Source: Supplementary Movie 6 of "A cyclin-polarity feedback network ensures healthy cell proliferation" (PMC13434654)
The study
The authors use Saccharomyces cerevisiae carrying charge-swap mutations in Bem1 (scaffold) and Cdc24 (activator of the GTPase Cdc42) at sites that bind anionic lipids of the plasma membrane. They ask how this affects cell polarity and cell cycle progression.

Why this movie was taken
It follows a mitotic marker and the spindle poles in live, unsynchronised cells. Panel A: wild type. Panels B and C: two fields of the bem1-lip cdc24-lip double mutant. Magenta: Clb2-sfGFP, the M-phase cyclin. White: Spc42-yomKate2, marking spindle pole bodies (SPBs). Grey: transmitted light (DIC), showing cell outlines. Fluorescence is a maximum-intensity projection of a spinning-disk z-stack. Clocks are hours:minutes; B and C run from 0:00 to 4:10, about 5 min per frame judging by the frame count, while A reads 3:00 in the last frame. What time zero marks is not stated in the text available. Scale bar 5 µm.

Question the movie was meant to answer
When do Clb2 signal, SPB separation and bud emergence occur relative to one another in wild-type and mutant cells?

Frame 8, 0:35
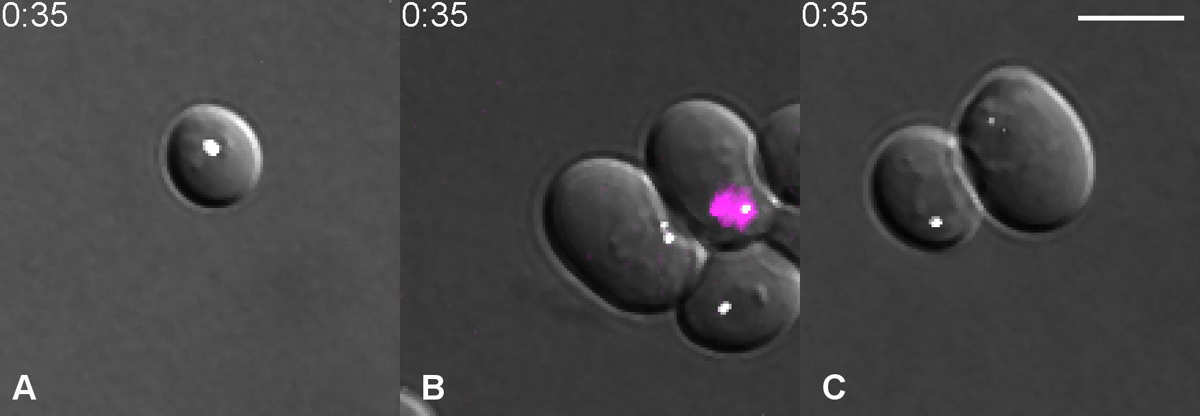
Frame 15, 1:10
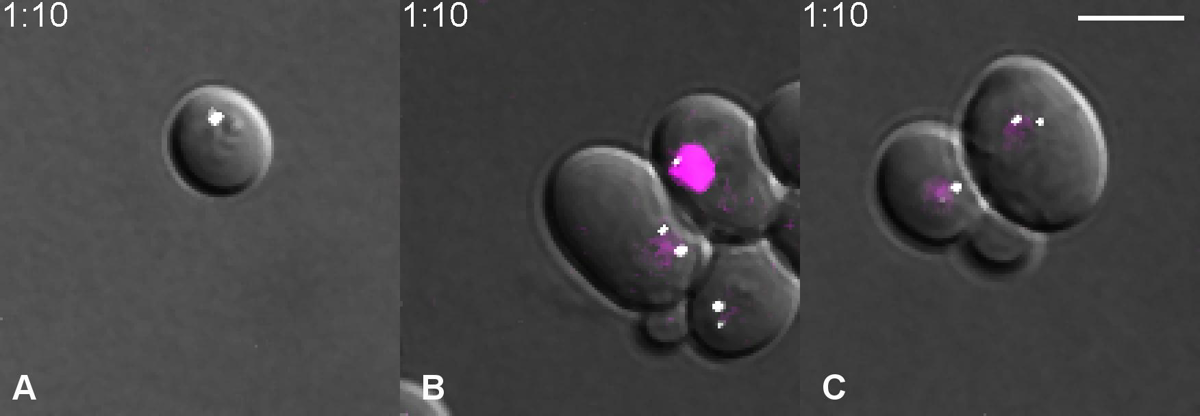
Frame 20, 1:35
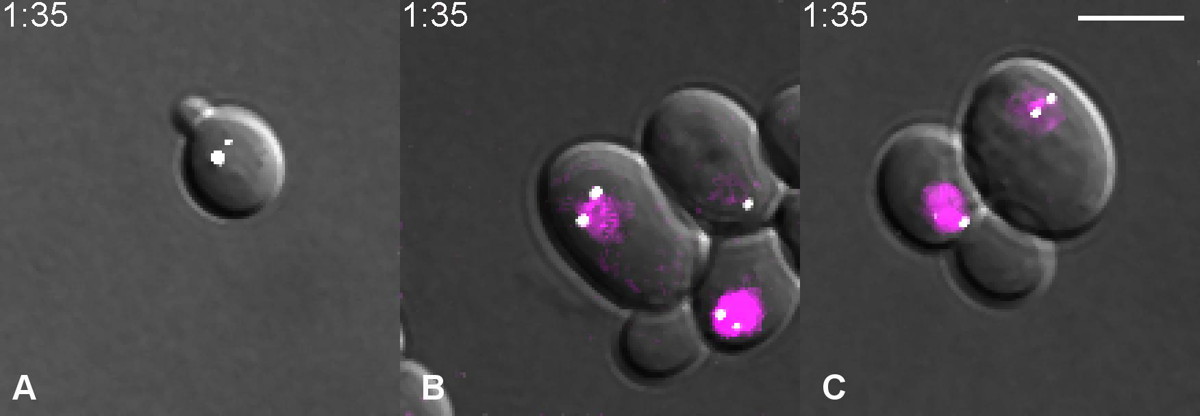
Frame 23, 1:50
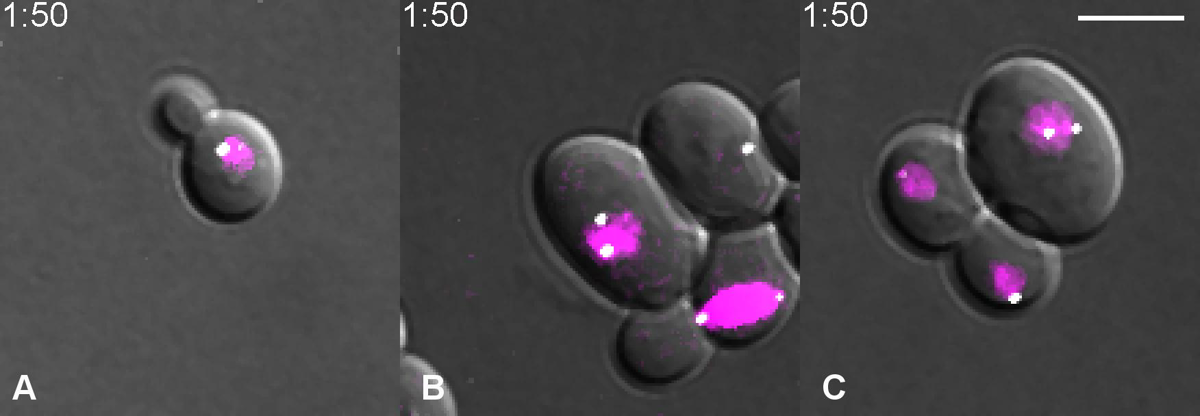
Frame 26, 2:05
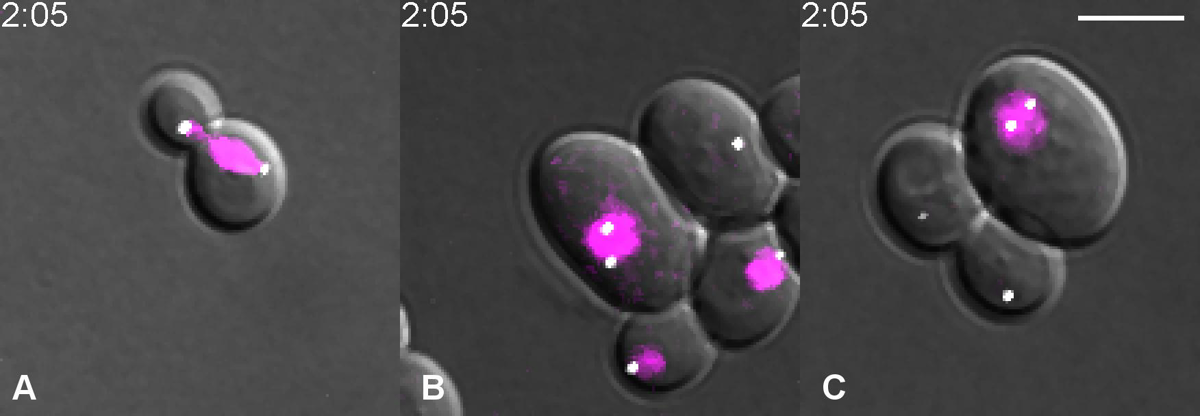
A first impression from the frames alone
Anaphase keeps a roughly constant interval from budding despite about two hours of separated poles and a much larger bud. Seen: the late-budding cell has separated poles by 0:25 and strong Clb2 by about 2:00, yet elongates its spindle only at 3:10, about 40 min after budding. Wild type also takes about 40 min, and bud-first mutants about 40 to 55 min. The late bud is clearly larger at anaphase than the wild-type bud (about 6 versus 4 µm across). Inference: if the cell only waited for a bud to exist or reach a threshold size, a primed cell with a fast-growing bud should divide sooner. Bud emergence may instead start a fixed-length process, such as septin-dependent recruitment of Hsl1/Hsl7 and removal of Swe1, or a slow spindle-alignment step. This rests on one late budder.

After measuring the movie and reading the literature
Budding-to-division time varies; one match proves little
One mutant yeast cell that budded very late split its nucleus 40 minutes after budding, much as the normal cell beside it did, but four such late-budding cells in three movies gave about 28, 40, at least 45 and about 50 minutes, so the match does not show a fixed timer.

The deciding tests, many late budders and a Swe1, Hsl1 or septin marker, cannot be run on these movies. What follows rests on 11 mutant intervals from 9 mother cells, four of them late budders.

Yeast normally buds before dividing its nucleus, and the kinase Swe1 delays mitosis when polarity fails. The first reader saw a mutant cell wait two hours with separated spindle poles, bud, and divide its nucleus about 40 minutes later, as wild type did, and suggested that budding starts a fixed-length process.

That cell's timing is real. Its poles are resolved at 0:25-0:30, its bud appears at 2:30, and its spindle goes from 2.5 to about 7.4 µm at 3:10. Wild type takes 35-40 minutes. The late bud is larger at anaphase, about 5.3 against 3.5 µm.

The generalisation is not supported. The four late budders took 27-30 minutes (Movie 5), 40 (the named cell), at least 45 (a second cell in panel B, still in metaphase at the last frame) and 50-55 (Movie 8). Bud-first mutants in Movie 6 took 40-60 minutes. In Movie 5 the late budder took half as long as its bud-first daughter (57-60 minutes).

Several measurements favour the first reader. Named cell and wild type agree within 5 minutes. The second panel B cell is censored barely past 40 minutes. Wild type itself ranges from 35 to about 85 minutes across movies, so comparisons between movies are weak, and the Movie 5 contrast is a single mother-daughter pair. Movie 4's delayed mutant (25-30 minutes) has no pole marker and is not counted as a late budder.

The paper's Supplementary Fig. 3d plots this cell beside wild type, with budding at about -40 and -35 minutes; no passage I read comments on the match. Supplementary Fig. 3a shows about 30 minutes from Myo1 ring to anaphase in the late budder against 60 in wild type. The paper attributes the mitotic delay to Swe1, growing with polarity-defect severity and near wild type in Cdc28-Y19F. Published wild-type data show that budded-phase duration falls with size at budding. Supplementary Fig. 5, Figs 3-6 and the peer review file were not opened, as no calls remain.

The simplest account is variable release from the known checkpoint, perhaps with spindle alignment: in the named cell a pole nears the neck, turns away and returns before elongation. Cause is inferred throughout. A minimum lag after budding is possible but untested. Low priority.

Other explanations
1) Fixed-length timer from budding. For: 40 against 35-40 min. Against: 2 of the 3 completed late budders differ (27-30 and 50-55 min), though one is in another condition. No Swe1, Hsl1 or septin signal. About 0.1.
2) Interval shortens with prior delay. For: in Movies 5 and 8 the late budder is faster than its bud-first mutant comparison (2 of 2), and the named cell (40 min) is at or below the 40-60 min of its bud-first neighbours. Against: no dose relation; the longest lead (120 min, 40 min interval) is not the shortest interval, and B upper is censored. About 0.25.
3) Spindle alignment contributes to the spread. For: in the named cell a pole nears the neck at frame 35, turns away at frame 36 and is at the neck at frame 38 before elongation. Against: one projected cell; panel C right divides its nucleus with no bud. About 0.3 as a contributor.
4) Absolute bud-size threshold. Against: anaphase at about 5.3 and 3.5-4.0 µm, and B upper undivided with a large bud. Size relative to the mother not measured. About 0.1.
5) Clock from SPB separation. Against: about 160 min in the named cell and 200 min in the unbudded cell. About 0.1.
6) Imaging artefact. Rejected for the named cell; the paper's kymograph gives the same timing.
These are not exclusive.

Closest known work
Nearest opened: PMC13434654 (source, read in passages): same cell and timing in Supplementary Fig. 3d, delay attributed to Swe1. It measures SPB separation to anaphase, not budding to anaphase. Left as new: only the tabulation of that interval in a few cells.
PMC6315284 (opened in passages): wild-type median budded-phase duration falls with size at budding. Different interval and cells, but against a fixed budded phase.
Not opened, search text only: PMC7876276 (haspin and the mitotic delay after polarization failure) and PMC2997804 (Swe1 levels track Cdk1-Clb2, Cdc5 and Hsl1).
From memory, not found in searches: work on bud sensing by Elm1/Hsl1 and on Swe1 responding to cytoskeletal perturbation rather than bud size. Leads only.

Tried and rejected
Constant interval: not upheld by the 4 late budders, though only one within-movie pair contradicts it strongly. Clb2 comparison: display saturates. My earlier use of Movie 4 as a late budder: withdrawn, no pole marker. My earlier title calling the match chance: withdrawn, chance was not tested. Bud frames were read by eye. Automatic SPB pairing in a check fails when other spots enter the box (WT before frame 26; B left at frames 39-43; B upper at frames 34-36, 39 and 43-47), so only rows matching the two visible poles were used. Bud-to-mother ratio, statistics and regression were not done. Searches found no paper reporting a fixed budding-to-anaphase time.

